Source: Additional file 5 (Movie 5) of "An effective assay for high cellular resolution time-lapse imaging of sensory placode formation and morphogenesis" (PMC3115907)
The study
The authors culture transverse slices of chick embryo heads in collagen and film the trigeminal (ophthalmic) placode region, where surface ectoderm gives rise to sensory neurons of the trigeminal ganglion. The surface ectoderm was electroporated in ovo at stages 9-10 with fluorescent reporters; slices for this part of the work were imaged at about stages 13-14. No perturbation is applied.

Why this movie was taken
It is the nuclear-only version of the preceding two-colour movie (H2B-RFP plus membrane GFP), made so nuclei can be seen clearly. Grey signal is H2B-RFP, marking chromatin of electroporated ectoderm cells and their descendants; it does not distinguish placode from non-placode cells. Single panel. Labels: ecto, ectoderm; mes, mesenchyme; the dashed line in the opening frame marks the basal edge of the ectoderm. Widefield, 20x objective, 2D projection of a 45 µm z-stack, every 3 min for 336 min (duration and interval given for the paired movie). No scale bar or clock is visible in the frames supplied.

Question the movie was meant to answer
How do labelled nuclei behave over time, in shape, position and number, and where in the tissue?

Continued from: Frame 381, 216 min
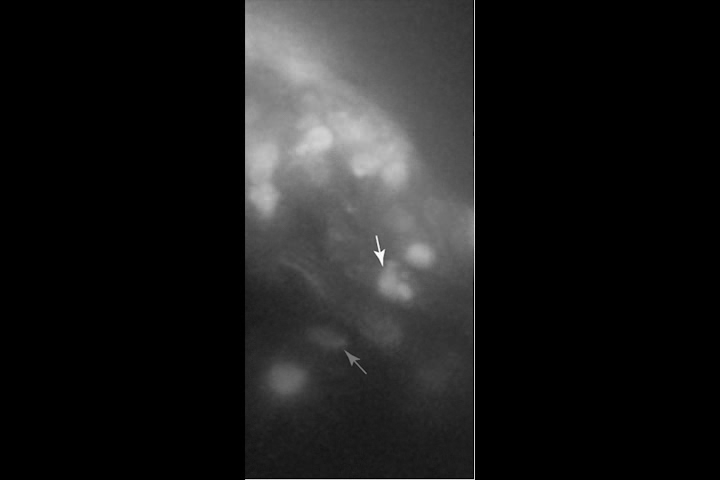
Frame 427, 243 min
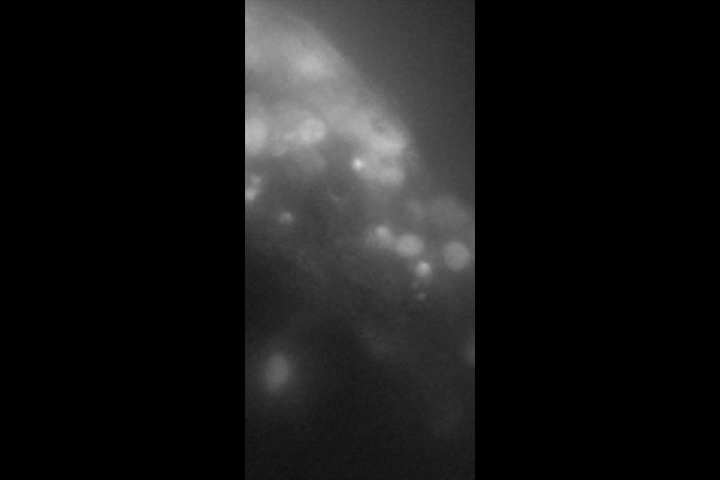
A labelled cell divides in the mesenchyme while chromatin condenses and fragments in the ectoderm. By 221 min the flat bar beyond the basal edge has given way to two faint masses that part across its short axis, where the authors outline two cells, and they are farther apart by 222. This confirms the metaphase reading. The deeper mass fades by about 228; the other, nearer the ectoderm, stays compact to 231 and is rounder and dimmer by 234, as in a re-forming nucleus, though defocus may contribute.

The arrowed ectodermal cell also parts into two masses at 221–225 min, across the authors' marked division plane. It may therefore have divided, as they annotate. Yet the masses regather around 234 and part again amid tiny fragments, and by about 240 have become smaller and brighter, covering roughly half and a quarter of the intact neighbour's area. The earlier ectodermal daughters broadened within about 20 min, so apoptosis or a failed mitosis remains likely.

At the field edge, the patchy nucleus breaks into several lobes from 225 min and one piece moves away, favouring apoptosis over prophase. A compact bright body appearing beside the crowded superficial nuclei may be pyknotic. Developmental death and culture or light stress both remain possible. The delaminated cell narrows and elongates in the mesenchyme.

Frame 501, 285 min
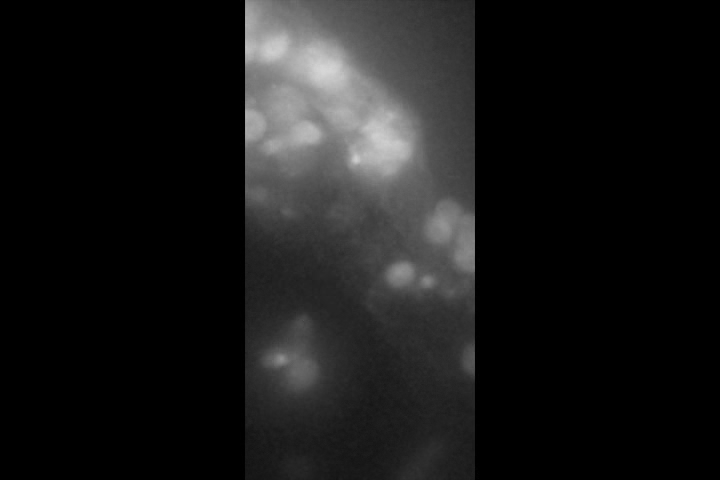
One product of the arrowed cell now leaves the ectoderm through its basal side. The compact body beside the smooth oval nucleus is the more apical of the two masses that parted at 221 min. It brightens by 249, is arrowed again at 257, then moves basally, fastest after 264, entering the gap in the marked basal edge at about 268 and reaching the mesenchyme by 271–278. Its oval neighbour stays behind, so drift cannot explain this. The other mass remains in the ectoderm as a small bright body, so the two products part company.

A dimmer, full-sized nucleus, marked by the authors' asterisk, follows through the same gap. It is stretched along the path at 278 min with the bright body at its leading end, as expected of a pliable nucleus squeezing through a narrow opening. Both near the delaminated cell's nucleus by 285 min. If the arrowed cell divided, as the authors annotate, a daughter is ingressing with a second cell behind it. Alternatively, a migrating cell carries engulfed apoptotic debris: the leading body is still less than half the neighbour's area 35–45 min after the masses parted. H2B-RFP shows no cell boundaries, so this stays open.

Fragments beside the oval nucleus fade, through dispersal, clearance or defocus.

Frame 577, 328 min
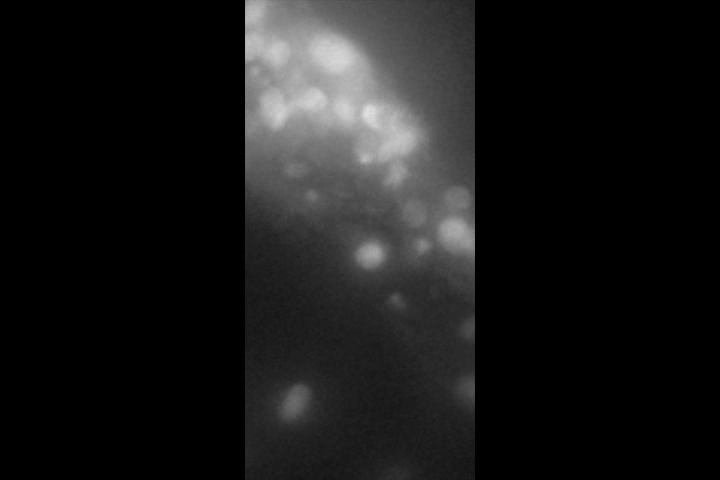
The labelled material that left the ectoderm is migrating on through the mesenchyme. The compact bright body still leads, reaching the edge of the field at 292 min, and the dimmer nucleus follows, passing the earlier delaminated cell's nucleus and leaving by about 314. Keeping the same order and a similar route fits cells delaminating in sequence or one cell carrying debris; separation between them makes the latter less certain. The earlier nucleus shows as a separate oval from about 293 min and itself moves roughly one nuclear length deeper by 316, without following the pair out of the field. The oval nucleus in the ectoderm does not move with it, so this is migration rather than drift.

In the ectoderm, two overlapping smooth nuclei near the field edge come apart into dim, round nuclei. Neither condensed, so this is cell rearrangement rather than division. The smooth nucleus at the basal side rounds up and brightens, perhaps approaching mitosis or coming into focus, while the small bright body beside it, the arrowed cell's other product, moves apically and away, probably debris.

The superficial crowd extends a basal point of labelled chromatin from 299 min, which becomes a separate, irregular mass by 328. This suggests basal displacement, possibly of a dying cell, but not exit.

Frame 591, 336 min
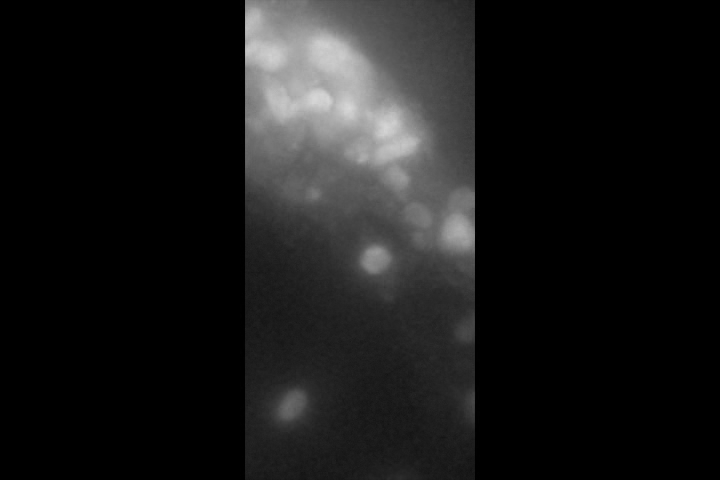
A nucleus beneath the superficial crowd is moving basally, and it is probably alive. The irregular mass I thought might be dying at 328 min narrows into a wedge with a basal point by 333, then at 336 becomes a smooth oval with a short basal tail, slightly deeper. A pliable nucleus pulled or pushed between tight neighbours would deform this way, whereas pyknotic chromatin should stay compact or fragment. It remains within the ectoderm, so delamination is not shown.

Above it, a nucleus resolves as a bright rod along the apical-basal axis. Lateral squeezing would explain this, although a metaphase plate seen edge-on is possible; no chromatids separate.

The round nucleus at the basal side stays smooth and uncondensed as it shifts slightly deeper, weakening my suggestion of approaching mitosis. Small bodies near it fade, through clearance or defocus. The resident mesenchymal nucleus barely moves, so the movie ends with ectodermal rearrangement continuing but no new exit.

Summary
The trigeminal-level surface ectoderm is a crowded epithelium that rearranges, proliferates and loses cells basally; H2B-RFP reports its chromatin. From 0 to 100 min, interphase nuclei shifted apically or basally in different directions on top of slice drift. Two cells in the basal half then divided without visiting the apical surface. The first formed a probable plate at 117–122 min and parted by 129; its chromatin broadened by 154. The second condensed at 157–159, formed a plate at 171 and parted by 174–180. Meanwhile the nucleus at the basal edge left: its cell lay mostly beyond the edge by about 154 and was clear of it by 180. A third division, at 208–222, took place in the mesenchyme just beyond the ectoderm. An arrowed ectodermal cell condensed at 199, broke into unequal pieces, then parted into two masses at 221; the authors annotate a division before ingression, but compact, fragmenting chromatin also suggests apoptosis. One mass left basally at about 268 with a dimmer nucleus behind it, and both had left the field by about 314. A field-edge nucleus fragmented from 225. Superficial nuclei were still deforming at 336.

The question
Largely answered for individual nuclei, not for totals. Labelled nuclei change shape and depth throughout the ectoderm: they stretch, taper and round up as they move. Divisions add nuclei in the basal half of the ectoderm (129, 174 and, less surely, 221 min) and in the mesenchyme (221 min), while fragmentation (206–243) probably removes some. Nuclei or chromatin leave basally at least twice, at about 150–180 and 268–278 min, and continue through the mesenchyme. Total number cannot be counted reliably, because projection overlaps nuclei, focus and brightness fluctuate, and nuclei cross the field edges. The basal edge is drawn only at 0 and about 268 min; between these, the paired membrane movie is needed to tell ectoderm from mesenchyme. Placodal identity, cytokinesis and cell boundaries are not shown by H2B-RFP.

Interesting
1. Mitosis away from the apical surface, and even outside the ectoderm. Known interkinetic behaviour predicts apical division, and ophthalmic placodal neurons are reported to exit the cell cycle before delaminating (PMC9953625). The mesenchymal division would be an exception, or that cell may not be an ophthalmic neuron precursor. I am confident of the second and third divisions, less of cell identity. Confocal imaging with membrane, laminin, phospho-histone H3, Pax3 and a neuronal marker could test this.

2. One product of the arrowed cell leading a dimmer nucleus out. This could be a daughter and a second cell sharing one basal gap, or a migrating cell carrying apoptotic debris. I am confident of the paired movement and of the leading body's origin, unsure which reading is right. Single-cell membrane labelling, laminin and a live caspase reporter would separate these.

3. Division or death in that cell. Its chromatin split, regathered and split again amid small fragments, and its two masses stayed small and bright while other daughters broadened within about 20 min. Apoptosis, failed mitosis or light damage could explain this, against the authors' annotation of a division. Cleaved caspase-3 in unimaged embryos and slices, lower light doses, and a tubulin reporter for spindles would help decide.

